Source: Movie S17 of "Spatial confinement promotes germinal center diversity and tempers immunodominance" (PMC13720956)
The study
The authors immunize mice and image explanted, living popliteal lymph nodes by two-photon microscopy, asking whether GC B cells stay within individual GCs and what happens when a confinement signalling pathway is lost.

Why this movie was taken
It is a reference recording for cell measurements, with no confinement-gene deletion listed. The mouse is Cre-ERT2 S1pr2 Rosa26 Ai14/+, imaged 10 days after NP-KLH footpad immunization, with tamoxifen on day 9. Orange: Ai14 (tdTomato) reporter, switched on by the GC-specific inducible Cre; the paper identifies tight clusters of reporter-positive cells as GCs. Magenta and cyan: purified naïve B cells labelled with CellTracker Deep Red and CellTrace Violet, respectively, transferred 18 hours earlier. Green: second harmonic signal. Single panel, a 55 µm stack about every 32 s for about 37 min; clock in min:sec; scale bar 50 µm.

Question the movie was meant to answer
What size and shape are transferred naïve B cells in an immunized lymph node, as a reference for judging the identity of reporter-positive cells seen outside GCs?

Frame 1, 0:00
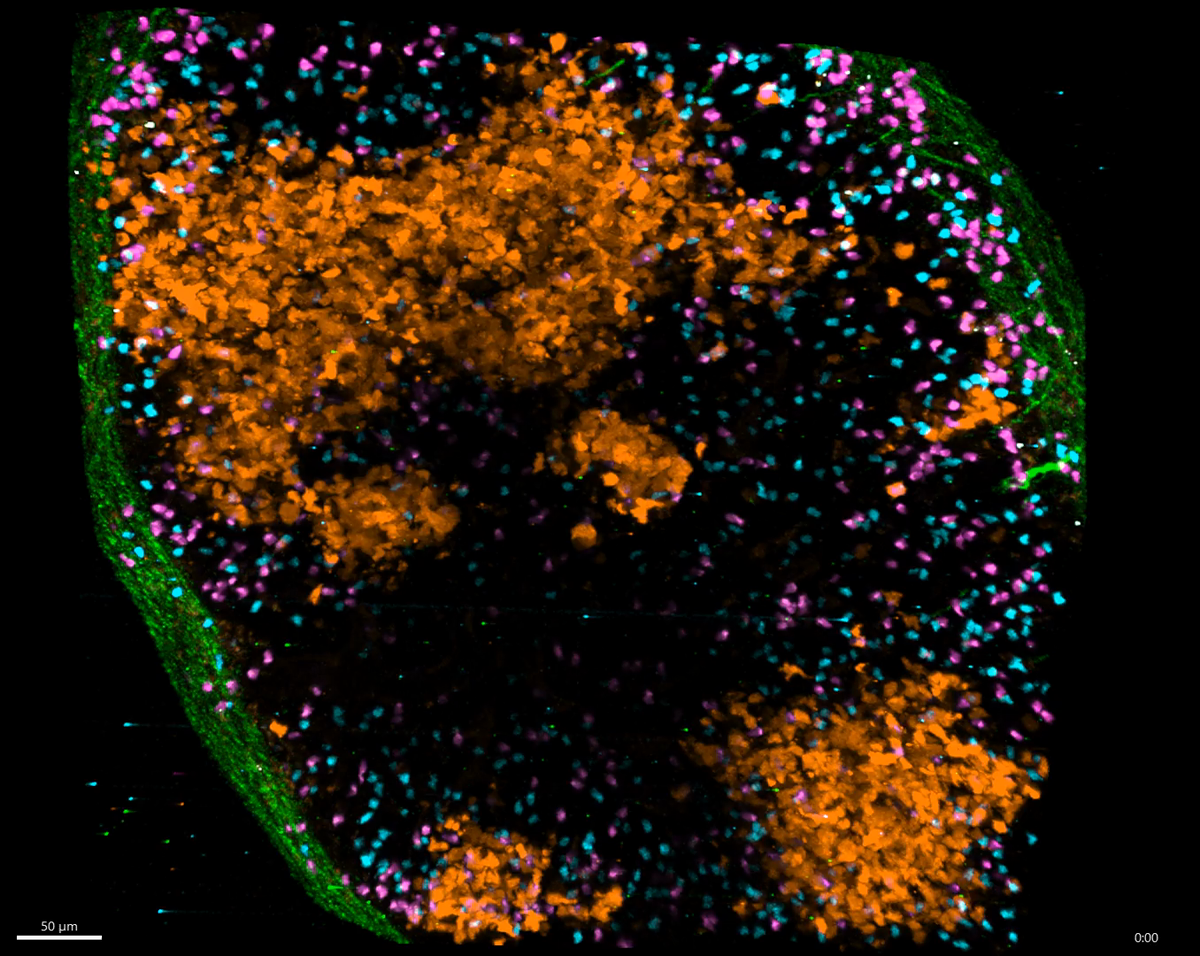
The lymph node's B cell follicles are ten days into a response, with activated B cells packed into germinal centers (GCs) while naïve B cells travel through the surrounding tissue. From other work, GC B cells divide, mutate their antibody genes and compete for antigen and T cell help, with S1PR2 signalling helping to hold them in the cluster. Naïve B cells enter from blood and use CXCR5 to enter follicles, where they scan CXCL13-expressing stroma for antigen (PMC9627044). Tamoxifen a day ago switched on tdTomato in S1pr2-expressing cells; these are mainly GC B cells, though S1pr2 is also active in some follicular helper T cells.

The reporter-positive cells now form several GCs, including one broad, possibly merged mass with a reporter-free gap about 20 µm across inside it, and a few cells lie apart. The transferred naïve cells of both dyes have already homed in: they crowd beneath the collagen capsule and lie around the GCs, but are sparse within them, and some apparent overlap may come from projected depth. They are compact, about 5–6 µm across and rarely over 7 µm, whereas many reporter-positive cells look larger and more irregular, as expected of activated blasts. The dark areas probably hold unlabelled cells. The recording tests whether this size and shape difference holds as cells move, giving a yardstick for reporter-positive cells outside GCs.

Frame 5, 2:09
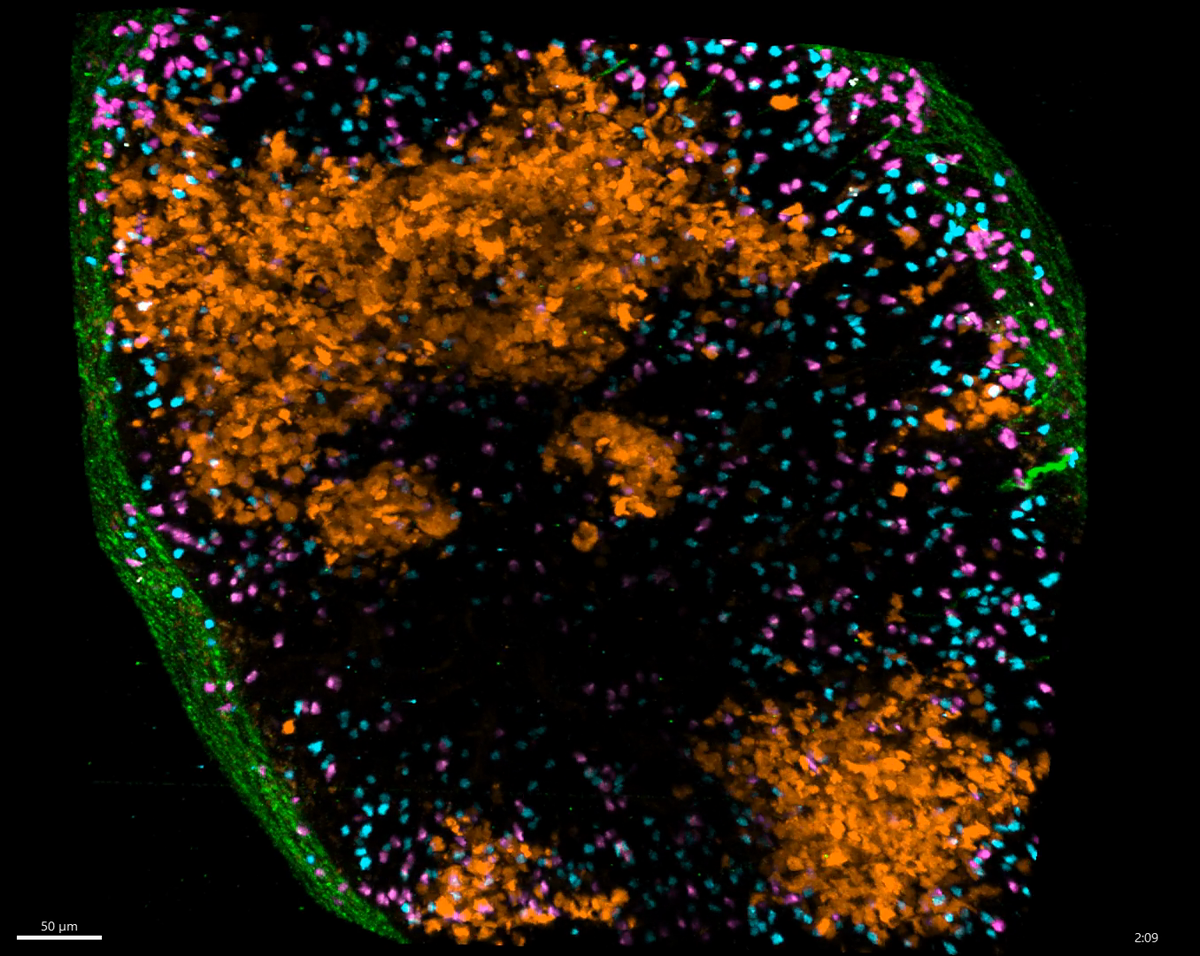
The naïve B cells are scanning the follicle while the GCs hold together as tissues of moving cells. In two minutes the naïve cells of both dyes have rearranged beneath and between the GCs, while the collagen capsule stayed put, so this is migration and not drift. They probably crawl along the stromal network by amoeboid motility; some stretch slightly, but most stay small and compact, so their size difference from the larger reporter-positive cells survives movement.

The GC borders broadly persist while the cells within them reshuffle. The small central GC has become more crescent-shaped, which may reflect cells moving within or through its edge, or out of the imaged depth. Two isolated reporter-positive cells between the large GC and the capsule changed outline repeatedly but moved only about 10–15 µm. The large round reporter-positive cell beside the small GC barely moved; it may be a rounded blast or a macrophage holding engulfed reporter-positive material. No cell can be seen travelling from one GC to another.

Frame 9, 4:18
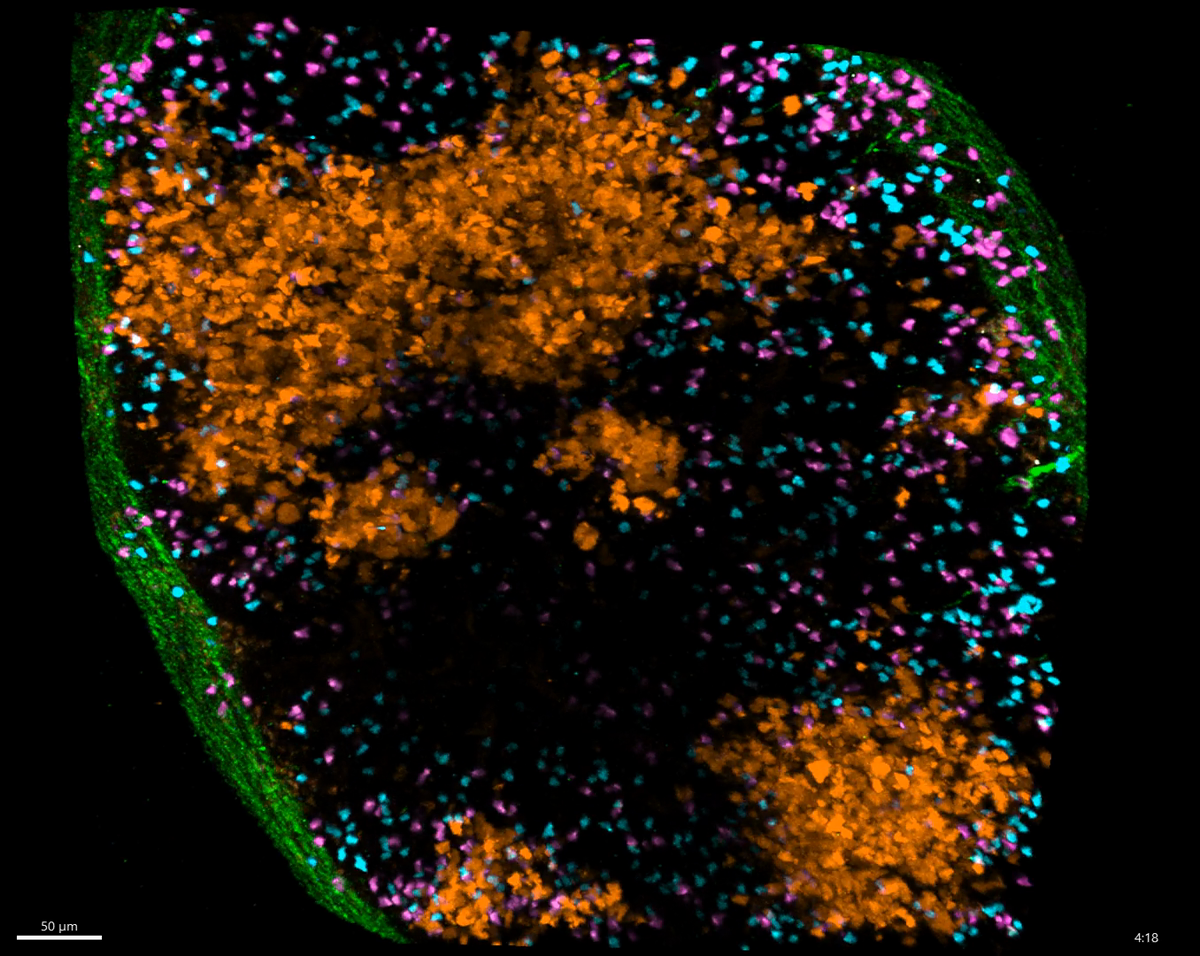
The GCs are keeping their borders while their cells stay active, so confinement here is not simple immobility; GC B cells probably crawl and turn back at the edge, though tracks would be needed to show that. In the small central GC, bright cells at the lower margin changed shape and regrouped as a loose cluster still touching the main body. This looks like local rearrangement, not departure, and weakens my earlier idea that its crescent might reflect cells leaving.

Reporter-positive cells outside the masses are also crawling. A bright one beside the edge of the large GC's arm moved about 13 µm away from it, turned briefly angular, and now stands clear with naïve cells between. This is a short step outward, but whether the cell came from inside the GC or only lay against it in projection is unclear. The small group by the capsule loosened, with naïve cells among it.

Naïve cells kept rearranging and stretched only modestly, so the size yardstick holds, while outline alone, which shifts within half a minute, is a weaker guide. The large round cell again barely moved.

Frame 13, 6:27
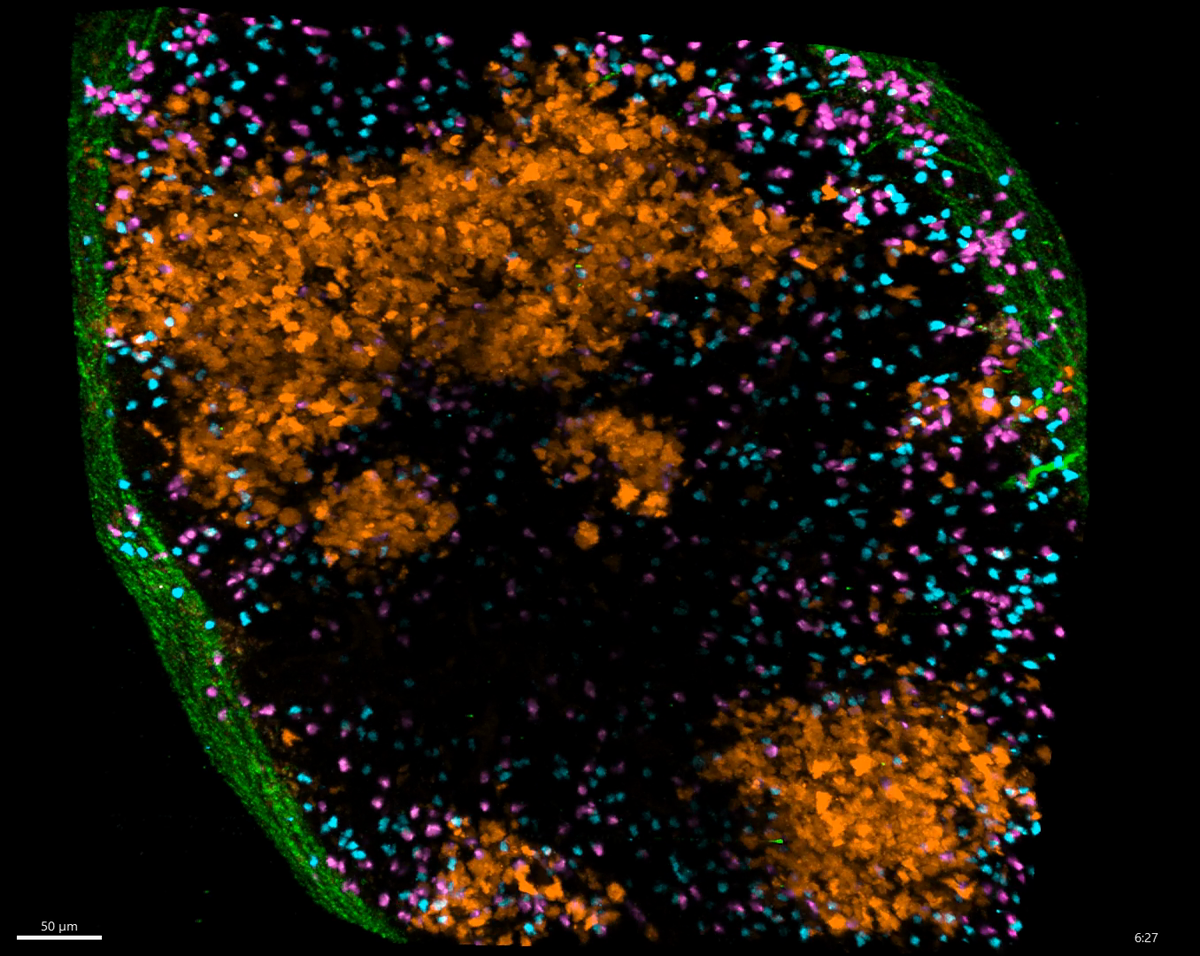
Reporter-positive cells outside the GCs are truly motile. The bright cell that had stepped off the edge of the large GC's arm stretched from a compact body into a bar at least 15 µm long, then thickened again while advancing roughly 13 µm through naïve cells toward the capsule. This is the elongate-and-retract cycle expected of amoeboid crawling, at about 6 µm/min. A second isolated cell, between the arm and the capsular group, travelled the other way, coming about 15 µm back from the capsule side in a stretched form. A third, between the small GC and the capsule, shifted about 10 µm. Their identity is open: they could be activated B cells or follicular helper T cells.

At the small GC's lower margin, the loose bright cells drew together against the main body, further support for local regrouping over departure. By the capsule, naïve cells continue to mingle with the small reporter-positive group, whereas the large GCs keep their outlines.

Naïve cells remain small and compact as they rearrange. Because one reporter-positive cell can look compact or bar-like within half a minute, size measured over time should be the safer yardstick.

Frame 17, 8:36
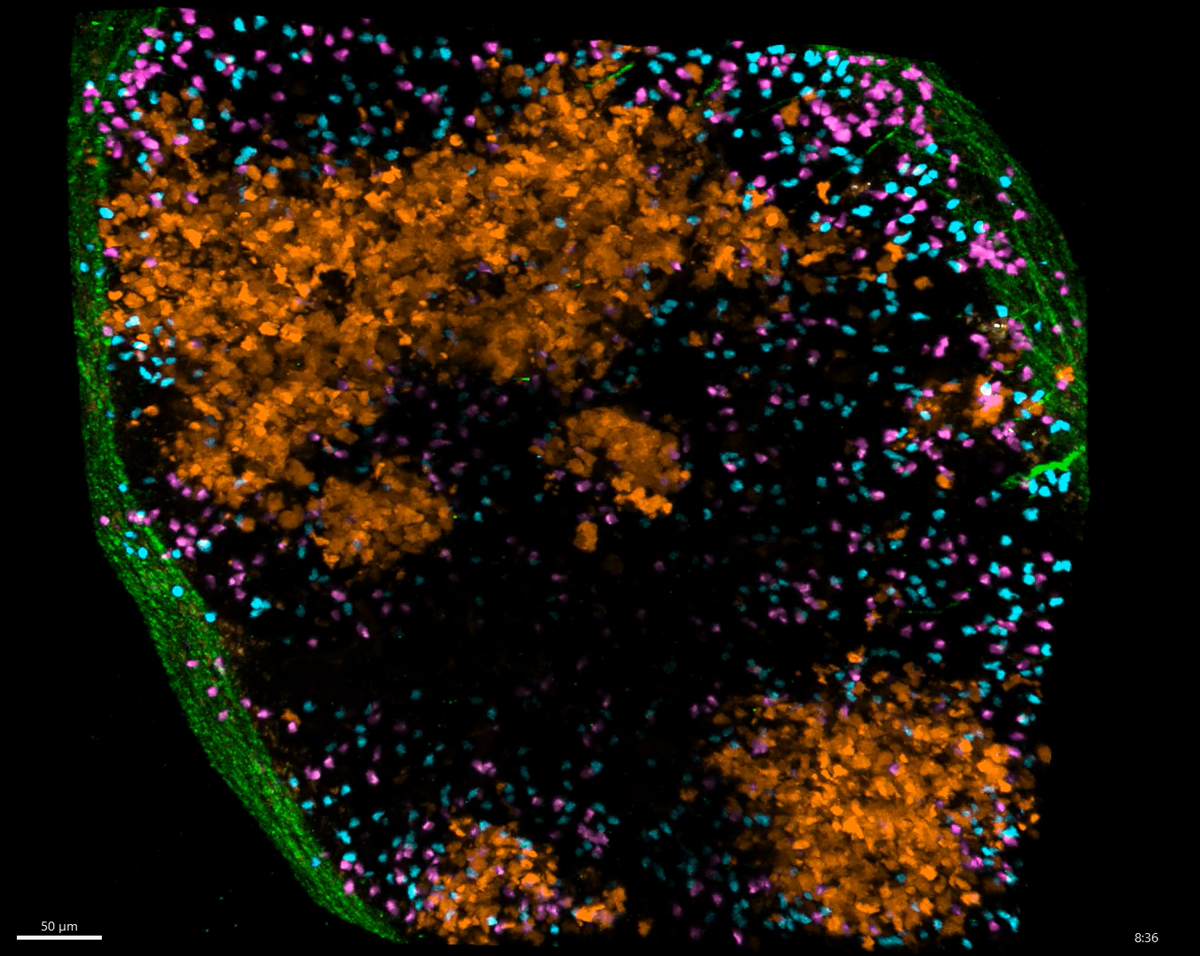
Reporter-positive cells outside the GCs are crawling locally in different directions, with no shared outward flow. Between the large GC and the capsule, the stretched cell that had been coming back from the capsule side reversed, became compact and moved about 13 µm toward the capsule again. A neighbour stretched and contracted, shifting about 8 µm back toward the GC. The bright cell that had stepped off the arm stopped advancing: it cycled between bar and compact with only about 4 µm of net movement. Such turning would suit a local search, though these paths are too short to show whether any cell leaves or joins a GC.

In the small capsular group, signal from both naïve dyes stayed on a bright reporter-positive patch throughout. This could be close contact, cells overlapping in depth, or a macrophage holding engulfed material, so this patch is a poor size reference.

The small GC's bright margin cells changed outline but remained attached, and the larger GCs kept their borders. The surrounding naïve cells still moved as small, compact bodies.

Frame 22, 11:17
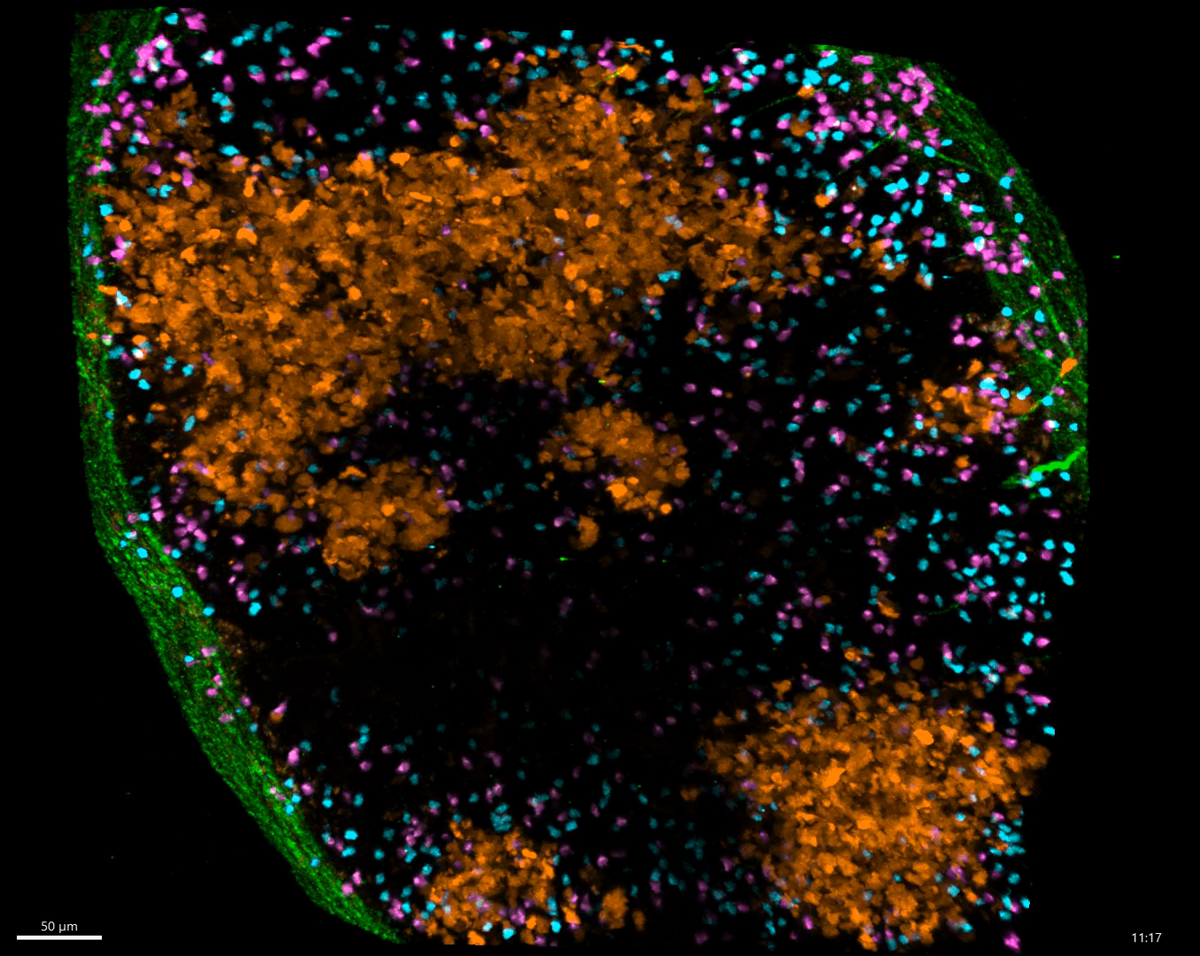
Naïve B cells are passing over or through the small capsular reporter-positive group rather than being held in it. The combined dye signal I described on its bright patch separated over this interval into individual small cells, so brief contact or overlap in depth now explains it better than engulfed material in a macrophage.

The small central GC has drawn its bright margin cells further into the main body, leaving a rounder, fuller lower edge, which fits local regrouping within a confined cluster. The lone large cell below it stayed in place and only changed outline.

Between the large GC and the capsule, the bright cell off the arm kept changing shape with under about 10 µm of net movement. The cell heading for the capsule stretched again, then shortened and stopped, and a Violet-labelled naïve cell now lies over it so that only its edges show. This is contact or overlap in depth, and it hides the reporter-positive cell without its having gone anywhere. The larger GCs kept their borders, and naïve cells stayed small and compact even near reporter-positive cells, so the size yardstick holds.

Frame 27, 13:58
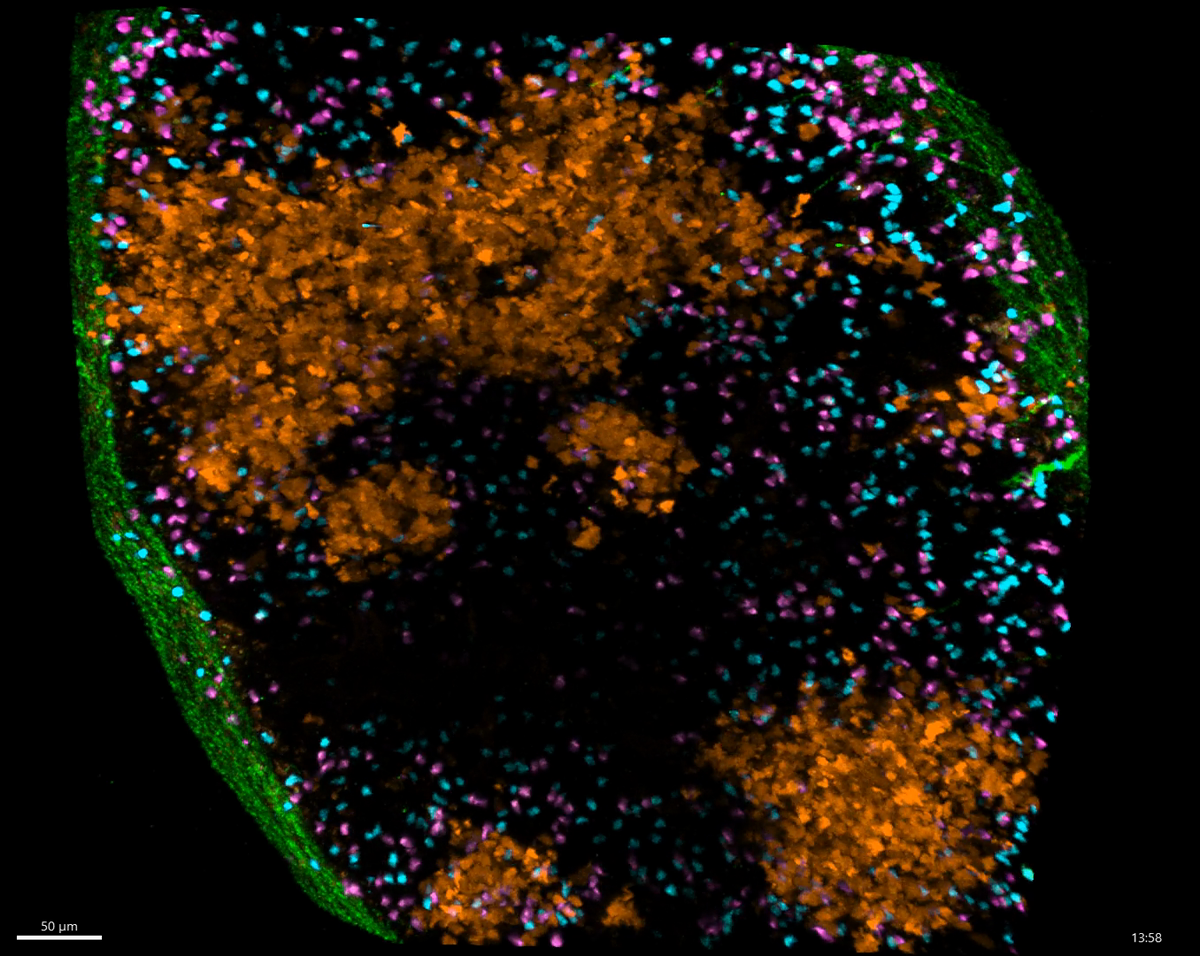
Reporter-positive cells are moving both ways between the large GC's arm and the capsule, so this zone looks like local two-way searching, not a one-way exit. The bright cell that had stood off the arm for several minutes travelled about 13 µm back toward the GC and stretched to about 15 µm, while dimmer neighbours spread into a loose file reaching further toward the capsule. Whether any of them came from the GC is unclear without tracks.

Inside the large GC, the reporter-free gap present since the start, about 20 µm across, keeps its place while its outline changes as reporter-positive cells shift along its rim. A few naïve cells of both dyes lie at its edge. It could hold a tingible-body macrophage, a cell type found to be stationary in living GCs (PMC7614509), or unlabelled cells between two lobes of the mass.

The small central GC is again ragged and notched, so the fuller lower edge I described was a passing rearrangement. Naïve cells kept moving as small bodies, even where they mix with the stretched cells, which supports size over outline.

